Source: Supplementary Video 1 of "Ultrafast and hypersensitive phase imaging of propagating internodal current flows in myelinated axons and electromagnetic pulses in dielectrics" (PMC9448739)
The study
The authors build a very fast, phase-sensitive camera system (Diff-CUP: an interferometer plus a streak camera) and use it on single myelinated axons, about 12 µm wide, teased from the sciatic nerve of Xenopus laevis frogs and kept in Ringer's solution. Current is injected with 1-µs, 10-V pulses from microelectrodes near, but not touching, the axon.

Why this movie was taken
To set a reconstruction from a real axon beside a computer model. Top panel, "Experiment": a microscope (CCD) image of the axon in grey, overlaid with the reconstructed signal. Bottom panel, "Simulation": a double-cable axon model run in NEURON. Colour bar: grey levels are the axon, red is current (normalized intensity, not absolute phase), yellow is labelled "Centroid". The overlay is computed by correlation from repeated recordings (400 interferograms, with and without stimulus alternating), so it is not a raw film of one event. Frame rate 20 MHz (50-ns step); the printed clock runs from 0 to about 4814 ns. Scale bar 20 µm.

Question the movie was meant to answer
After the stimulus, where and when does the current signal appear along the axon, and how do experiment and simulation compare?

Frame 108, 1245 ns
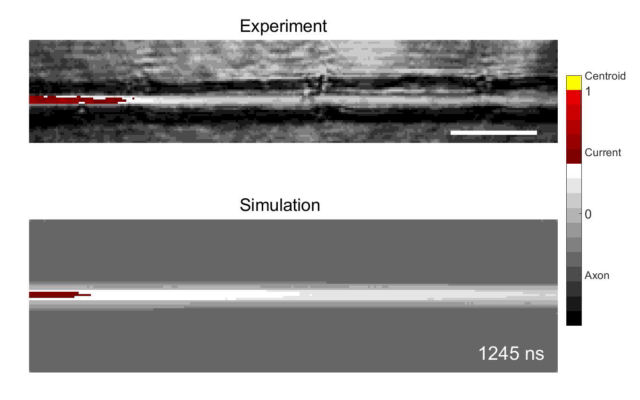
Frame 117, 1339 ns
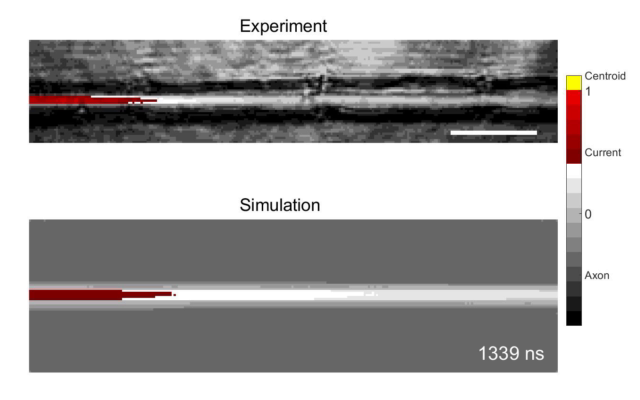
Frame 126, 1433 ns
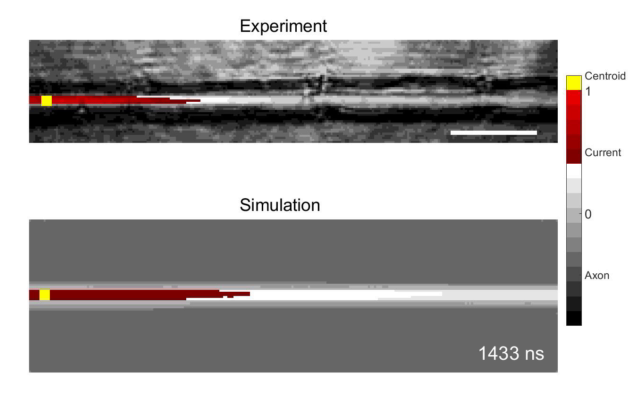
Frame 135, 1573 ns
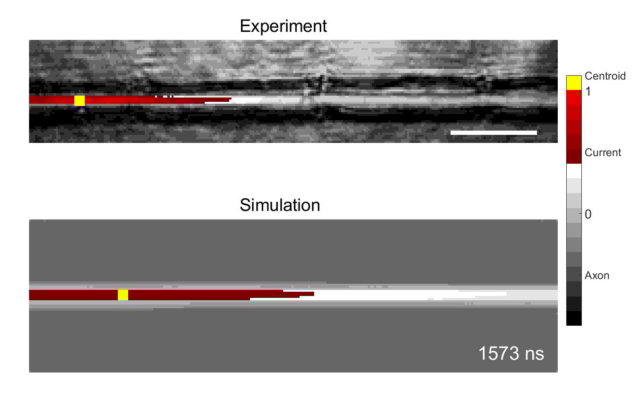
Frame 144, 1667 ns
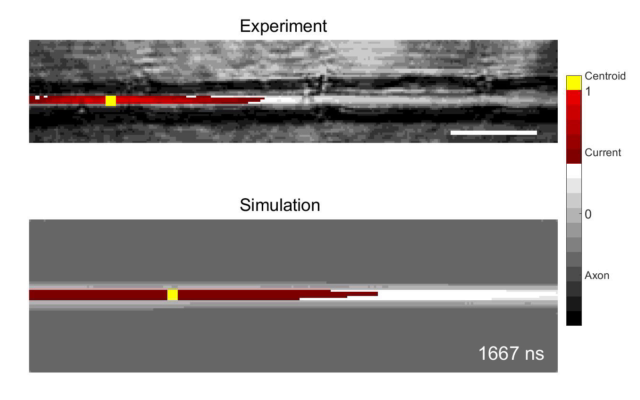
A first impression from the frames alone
The real signal is delayed along the fibre but not visibly attenuated, which a passive RC cable cannot do. Frames and notes: the crest travels at about 69 m/s. The signal above the resting image is about 0.8 µs wide at half height and nearly equally tall everywhere. Established: in a diffusive cable, phase delay and attenuation per unit length are equal for each frequency component, apart from leak. Inference: a sub-microsecond pulse delayed by about 1.7 µs over about 120 µm should lose most of its fast content and become much smaller and broader, as the model does in width. Delay without loss therefore suggests one of three things: each position was normalized to its own peak, the correlation step imposes a template, or the optical signal follows a wave that is not RC-limited. An inductive-like or coupled mechanical/electric mode is speculative. This is stronger than saying the real axon merely differs from the model.

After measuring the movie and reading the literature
Undiminished nerve pulse is drawn, not measured
In all six filmed frog axons the pulse that seems to run without shrinking or spreading is nearly the same bell-shaped curve slid along a picture at the fitted speed, so the movies cannot show whether the real current fades.

What is untested comes first: no unnormalized signal or drawing code is available, so how much the real current fades in these axons remains unknown.

A current passing along a resistive, leaky fibre should arrive later, smaller and broader. The first reader saw that the red signal arrives later but neither smaller nor broader. That is correct in the pixels, in 6 of 6 axons. In Video 1 peak height is 7.36 ± 0.17 levels (end/start 1.01), width at half height 820 ± 38 ns (1.04) and delay 1.77 µs. The coarse colours would not have hidden a loss: synthetic pulses decoded in the same way reveal a 10% decay or a 20% broadening. The cable argument is also sound; a simplified cable with the paper's constants loses about sixfold over 120 µm.

But the pulse is too regular to be a recording. A single sliding Gaussian explains 97.5% of the decoded variance, and its timing is straight to 7.5 ns. The paper's example of measured peak times scatters by about 0.24 µs; scatter of that size would have shown as about 211 ns. Five further axons carry nearly the same curve, 763 to 827 ns wide, although speeds differ fourfold. Those speeds follow the supplementary table in order, 4 to 7% high, r² 0.9998, and Video 1 fits the sixth entry.

Methods say a Gaussian template was used and that both videos were made by merging time shifts into the still axon image. The underlying curves are irregular, with features several microseconds wide, and controls undulate similarly. The model, which decays in Fig. 3c, is drawn nearly equal in height in Fig. 3g and in the movie.

Some measurements went the other way. Axon 1 of Video 2 loses 5% of its height; axon 3 is lower and noisier; axon 5 narrows near its crest. Video 1 broadens 9% near its crest, and its scatter exceeds that of my ideal drawn pulse. These changes are small and mixed in sign, and their cause is untested.

So normalization and an imposed shape, the reader's first two options, account for the display. A lossless wave has no support. Such theories exist, and cortical axons show attenuating internodal waves, but these movies cannot decide. Signal regions were also chosen partly for matching expected speeds. The source states the method, not this consequence. Unnormalized phase against time at several positions would settle it.

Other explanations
1. Correlation plus template matching alone flattens a truly decaying pulse (about 3% as the sole cause). For: with Pearson correlation a toy input end/start ratio of 0.14 became 0.52-1.19. Against: covariance correlation kept 0.19-0.39, most settings kept much of the broadening, and the plotted pipeline output is irregular and far wider than the movie pulse. It may contribute.
2. A true non-RC wave travelling without loss (about 1%). For: delay without loss is displayed, and theories exist. Against: nearly the same Gaussian in 6 of 6 axons at 59-234 m/s, and the stated rendering. No amplitude evidence survives.
3. Ordinary passive cable flow underneath, hidden by the display: compatible with the main explanation, untested. My single-cable estimate (paper's constants, core ratio 0.7 assumed, one run with the source at the edge of the field) gives over 120 µm a peak ratio of 0.16, added peak delay about 3.1 µs and FWHM 1.3 to 10.5 µs. The reader's cable argument is sound physics applied to a drawn pulse.
4. Selected common noise. Signal regions were "identified by the similar shape of the peaks with correct temporal shifts that matched the simulated and reported speeds". Whether propagation itself is partly selected cannot be settled here.

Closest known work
Nearest, opened: PMC9448739 (source). Same data and movies; its Methods already contain the cause. What is left as new is only the check that height, width and straightness of the movie pulse carry no independent data in 6 of 6 axons.
PMC6978798 (Cohen 2020, passages opened): same double-cable circuit, with attenuating, slower internodal waves; differs in being cortical action potentials at much lower time resolution.
PMC7351862 (passages opened): theory of near-undamped plasmon-polariton conduction at about 100 m/s; it resembles the exotic reading, but says modes damp over a short distance unless nodes supply energy.
PMC5451471 (opening seen in search only): theory of solitonic electrotonic conduction.
PMC10681363 (opening seen in search only): template bias in cryo-EM, the same caution in another field.

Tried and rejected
Flatness as colour saturation or coarse levels only: rejected, since a 10% decay or 20% broadening survives the same quantization and decoding. Width scaling with speed: not seen in the five Video 2 axons. Template matching alone as the sole cause: disfavoured by the toy pipeline, not excluded. Consistent loss or spread: not found; the small trends have mixed signs. Cable runs with the source 100 or 400 µm away were truncated by simulated time and are not used. Early scale-bar searches used wrong rows, corrected; a first Video 2 run failed on memory.

